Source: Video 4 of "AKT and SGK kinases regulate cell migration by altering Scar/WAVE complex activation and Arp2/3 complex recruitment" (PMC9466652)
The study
The authors use Dictyostelium cells lacking the kinase PKB/AKT (gene pkbA), the SGK-family kinase PkgB (gene pkgB), or both, and examine cell movement, protrusions, the actin cytoskeleton and its regulators, the Scar/WAVE and Arp2/3 complexes.

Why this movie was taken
To follow polymerised actin in living cells of each genotype during migration. Cells express Lifeact-mRFPmars2 (red), which labels F-actin. They were grown on bacteria, then allowed to migrate under agarose in a folate gradient, and imaged by AiryScan confocal microscopy (63x). Four panels are stacked vertically, labelled from top to bottom: Ax2 (the parental, wild-type strain), pkbA-, pkgB- and pkbA-/pkgB- (double knockout). One frame every 3 s; the printed clock runs from 00:00 to 00:57 (min:s). Scale bar 10 µm. The direction of the gradient is not marked. Brightness and contrast were adjusted for display.

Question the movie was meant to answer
Where in the migrating cell is F-actin found, and how does it change over time, in each of the four strains?

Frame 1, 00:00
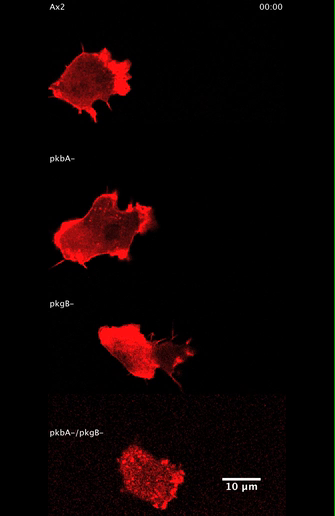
These vegetative Dictyostelium cells crawl by assembling actin where the edge should advance and contracting it elsewhere. From other work, folate receptors signal through G proteins and Ras, Scar/WAVE then activates Arp2/3 to build branched actin at the front, and myosin II contracts the rear cortex. PKB/AKT and PkgB are related kinases activated downstream of Ras and TORC2. Removing one or both tests whether they control where, and how persistently, actin polymerises, and whether they cover for each other.

The Ax2 cell already looks polarised: Lifeact gathers in one broad, ruffled protrusion, the cortex is thin along the flanks, and a small actin-rich tip, probably the tail, lies opposite. The pkbA- cell spreads its F-actin over several sites, with a lobe at one end, a thick band at the other and patches between, plus small puncta that could be endocytic or adhesion-related. The pkgB- cell is strongly labelled across one half, while its dimmer lobe bears filopodia and small tip patches. The double mutant carries puncta across its whole footprint and short patches along one edge, without a broad actin-filled protrusion.

Its noisy background suggests weak reporter signal, so brightness cannot be compared between strains. One frame cannot tell which ends are advancing.

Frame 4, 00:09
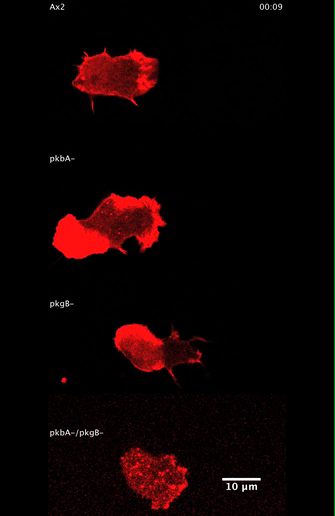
The Ax2 cell now shows which end leads: its broad actin-rich lobe advances about 7 µm and the opposite tip follows nearly as far, so protrusion and rear retraction are well coupled. A dimmer sheet extends beyond the dense Lifeact patches, probably as the branched network turns over. A flank protrusion thins to a spike that stays near its original place while the body passes, suggesting local adhesion.

The pkbA- cell builds F-actin between two lobes, merging them into one wide, ruffled front. This front gains only about 2 µm, while the rear hardly moves and rounds into an intensely labelled mass.

The pkgB- cell leads with its dim, filopodia-bearing lobe, and its bright half is the rear, which draws in and becomes smoother. In both single mutants the bright rear could reflect cortical contraction, but also thicker, rounded cytoplasm.

The double mutant shifts by only about 1 µm. Its puncta rearrange, but no dominant front forms.

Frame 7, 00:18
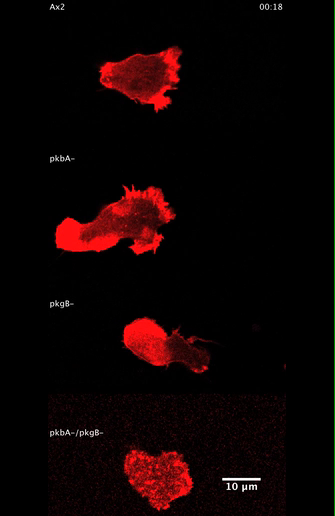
The Ax2 cell keeps front assembly matched to rear retraction: its front gains about 6 µm while the tail comes in about 7 µm. Dense Lifeact fills the dim leading sheet, then the front splits into two actin-rich lobes around a cleft, probably as local Scar/WAVE patches compete. The tail turns from a point into a blunt, F-actin-rich end, consistent with cortical contraction. The flank spike fades roughly where it stood, probably as its adhesion releases.

The pkbA- cell still polymerises actin vigorously, but partly sideways, raising spikes on its flank and separating a lower lobe from the main arc, so the merged front did not last. Its front gains about 3 µm while the rear narrows but moves under 1 µm, stretching the cell.

The pkgB- cell moves only about 2 µm. It loses one filopodium, and its leading lobe narrows around a small F-actin tip patch.

The double mutant gains about 1 µm at its leading side and half that at its rear, with short edge patches but no dominant front. Its whole footprint brightens by about a quarter, interior and edge alike, which fits a shift in focus better than new polymerisation.

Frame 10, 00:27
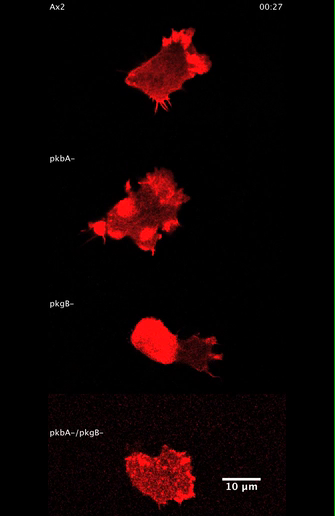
The Ax2 cell settles the competition between its lobes: the lower one stops growing and collapses into thin, fixed spikes, probably retraction fibres, while actin assembly continues in the other. The cell turns toward this winner, which divides again into two dense Lifeact lobes. Front and tail still advance together, each by roughly 7 µm.

The pkbA- cell finally frees its rear, which comes in about 9 µm, most of it after 00:21, and shrinks to a small knob trailing fine fibres. Its earlier lag was therefore delayed release rather than lasting failure. Its front spreads about 5 µm, but rounded Lifeact patches intensify within the body; these could be macropinocytic cups, ventral actin or locally thick cytoplasm.

The pkgB- cell widens its dim lobe and concentrates F-actin on a few narrow projections, gaining about 3 µm, while its bright rear follows by 2 µm.

The double mutant reshapes its edge with small, local bumps, moving about 1 µm.

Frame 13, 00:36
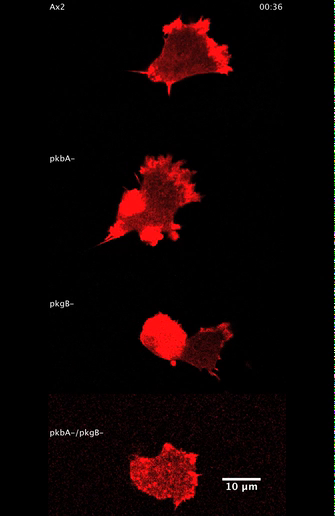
The Ax2 cell resolves its split front by filling the gap between the two lobes, making one broad F-actin arc that then breaks into denser patches. The front gains about 5 µm and the tail follows by 5–6 µm, drawing out a fibre behind it. The flank spikes stay close to the same spot as the body passes, merging into one that shortens by about 4 µm as it is pulled in.

The pkbA- cell moves its front F-actin from a diffuse area to a ragged rim over a dim interior, much like Ax2, and advances about 4 µm. Its rear follows by about as much, tapering into fibres. Two rounded masses persist in the rear half and bulge at the margin without opening into rings, which weakens the macropinocytic-cup idea and favours thick, perhaps contracting, cytoplasm.

The pkgB- cell first lines its leading edge with F-actin patches, widening the lobe, then keeps actin mainly at one corner, which gains about 5 µm while the rear follows by 2–3 µm. A small bright body touching the rear could be a bleb, a shed fragment or one of the particles that drift through this field.

The double mutant creeps about 1 µm, making only short spikes.

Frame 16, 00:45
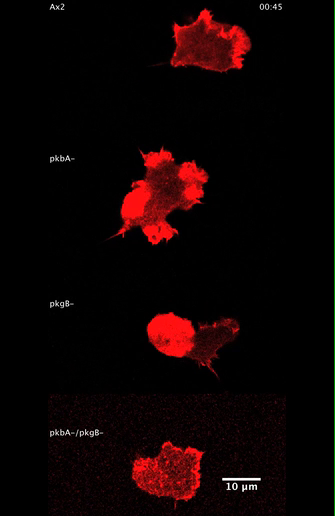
The Ax2 cell keeps its cycle going: its upper edge withdraws into spikes while actin assembly swells the neighbouring lobe, then a ruffled F-actin band refills the gap. The front gains 5–6 µm and the tail about 7 µm. The flank spike is drawn in and the trailing fibre fades, consistent with adhesion release.

The pkbA- cell loses its continuous rim, concentrating F-actin into a spiky upper patch and two dense side patches separated by weakly labelled edge. With assembly split this way, the front gains only about 2 µm, while the tail thins and draws in by 2–4 µm. A ring about 3 µm across with a dark centre opens at the outer margin of one rear mass. It could be a small macropinocytic cup, a curled ruffle or a bleb regaining its cortex. The other mass stays solid.

The pkgB- cell replaces its dense corner patch with a thinner, rounded rim, and both ends advance about 2 µm. The small bright body beside its rear parts from the cell by 00:39 and is gone 3 s later. That gap argues against simple bleb retraction and favours a shed fragment or passing particle.

The double mutant moves about 1 µm, its F-actin now forming a low, scalloped but nearly continuous rim along the leading side. Puncta remain across the footprint.

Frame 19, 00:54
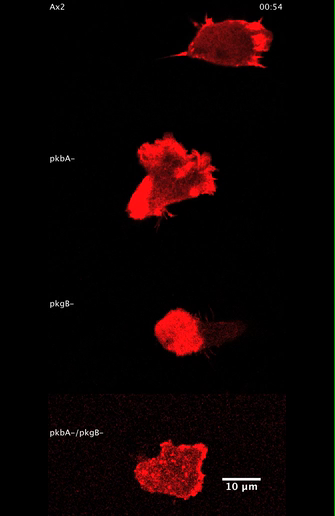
The Ax2 cell consolidates its front: the ruffled F-actin band contracts sideways into one compact patch flanked by spiky corners, while still gaining 5–6 µm. Its upper flank is drawn in, leaving spikes, and the rear narrows and advances about 4 µm, pulling out a thicker tail fibre. Net motion is therefore still well coupled.

The pkbA- cell reduces its competing sites. The lower lobe loses its ring by 00:48 and collapses into branching fibres. The ring lasted under 10 s, whereas macropinocytic domains in Ax2 cells last 30–130 s [PMC7614961], so a curled ruffle or short-lived bleb is more likely than a feeding cup. Meanwhile, F-actin spreads between the upper and side patches, nearly joining them in a wide front that gains 2–4 µm. The solid rear mass shifts only 1–2 µm as its trailing fibre is lost.

The pkgB- cell loses its leading rim and long spike. The lobe becomes narrow and dim yet extends 1–2 µm, so weaker assembly or a lobe leaving focus could explain it. Its rear follows by 2 µm.

The double mutant gains 1–2 µm at its leading corner, keeping its thin leading rim. Puncta still cover the footprint.

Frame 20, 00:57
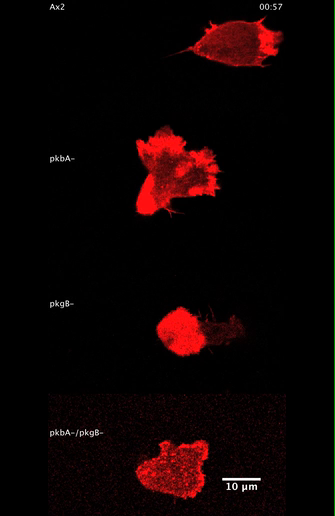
The Ax2 cell keeps its F-actin confined to one narrow front, which gains about 2.5 µm in these 3 s. The spiky corners beside it stay nearly in place and thin out, so growth has probably stopped there. Its tail base follows by about 2 µm and the trailing fibre thins.

The pkbA- cell still divides assembly: an upper F-actin band pushes out a dimmer tip by 1–2 µm, while the separate side front gains about 1 µm and the cleft between them deepens. Its rear mass draws in by about 2 µm, leaving branched fibres.

The pkgB- cell restores small Lifeact patches at its lobe's tip without clear advance, so local assembly persists there. The double mutant extends its leading corner by under 1 µm, and the notch between two edge bumps deepens.

Across the movie, all four cells polymerise actin, but Ax2 most reliably returns to one dominant front. Net speed falls from about 40 µm/min in Ax2 to 25 in pkbA-, 15 in pkgB- and 7 in the double mutant. That order would fit overlapping kinase roles, though one cell per strain cannot establish it.

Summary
Dictyostelium cells crawl by building F-actin at a leading edge and bringing in the rear; from other work, Ras signalling, Scar/WAVE and Arp2/3 drive the front, and myosin II the rear. The Ax2 cell kept these steps coupled: front and tail each moved 36–39 µm in 57 s. That is about 40 µm/min, against averages of 8–12 µm/min reported for vegetative cells under agarose [PMC5800805], though the study's own DIC movie (Video S1) shows a wild-type cell at nearly 30 µm/min. Its front split at 00:18, refilled by 00:33, broke up again and was compact by 00:57. The pkbA- cell polymerised actin at several sites. It stretched until 00:18 while its rear held, released that rear by 00:27, then split its front again by 00:45; it turned as it went and moved about 23 µm overall. The pkgB- cell advanced about 14 µm behind a dim lobe with small, changing tip patches, followed by a bright, rounded rear. The double mutant crept about 7 µm with short edge patches, later a thin leading rim, and puncta. AKT and PkgB may therefore help organise and sustain one front, possibly with overlapping roles. The speed differences do not all recur in single cells of the study's other movies: in Video S1 the pkbA- cell keeps pace with wild type, and in Video S5 a double mutant covers about 29 µm in 72 s.

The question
In Ax2, F-actin concentrates in one ruffled front, with thin flank cortex and a smaller tail accumulation; the front repeatedly splits and refills (00:18, 00:33, 00:57). In pkbA-, it forms large, competing fronts plus dense rear masses (00:18, 00:45, 00:57). In pkgB-, it occupies small tip patches and spikes, while the strongest Lifeact signal stays in the rear (00:18–00:57). In the double mutant, it lies in puncta and short rim patches, joined from 00:45 by a thin, nearly continuous rim on the leading side, but never in a broad actin-filled front. The movie answers location and dynamics clearly for these individuals, but only partly for the strains: one cell each, unequal reporter signal, saturated rears in both single mutants, one focal plane and an unmarked gradient.

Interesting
1. The pkgB- cell keeps a bright, smooth rear and a dim front throughout. This could mean excess rear cortical actin or simply thicker cytoplasm, and the saturated display hides any structure there. I am confident of the asymmetry, not its cause. Z-stacks, a cytosolic volume marker for ratio imaging, and myosin II-GFP would separate these.

2. The pkbA- rear holds while the front advances, then comes in about 9 µm between 00:18 and 00:27, trailing fibres. Delayed adhesion release or late myosin contraction could explain this. Confidence is moderate, since it happened once. Longer movies of many cells, with interference reflection microscopy and myosin II-GFP, would test whether stick–slip release recurs.

3. The double mutant carries puncta across its footprint throughout, but the pattern is short-lived: it partly matches from one frame to the next, at fixed positions on the substrate, and is nearly unrelated 9 s later. They could be brief endocytic actin patches or short-lived ventral foci; long-lived adhesions fit less well. Confidence is low because the signal is noisy. TIRF with clathrin and paxillin markers, expression-matched cells and re-expression of either kinase would test this.

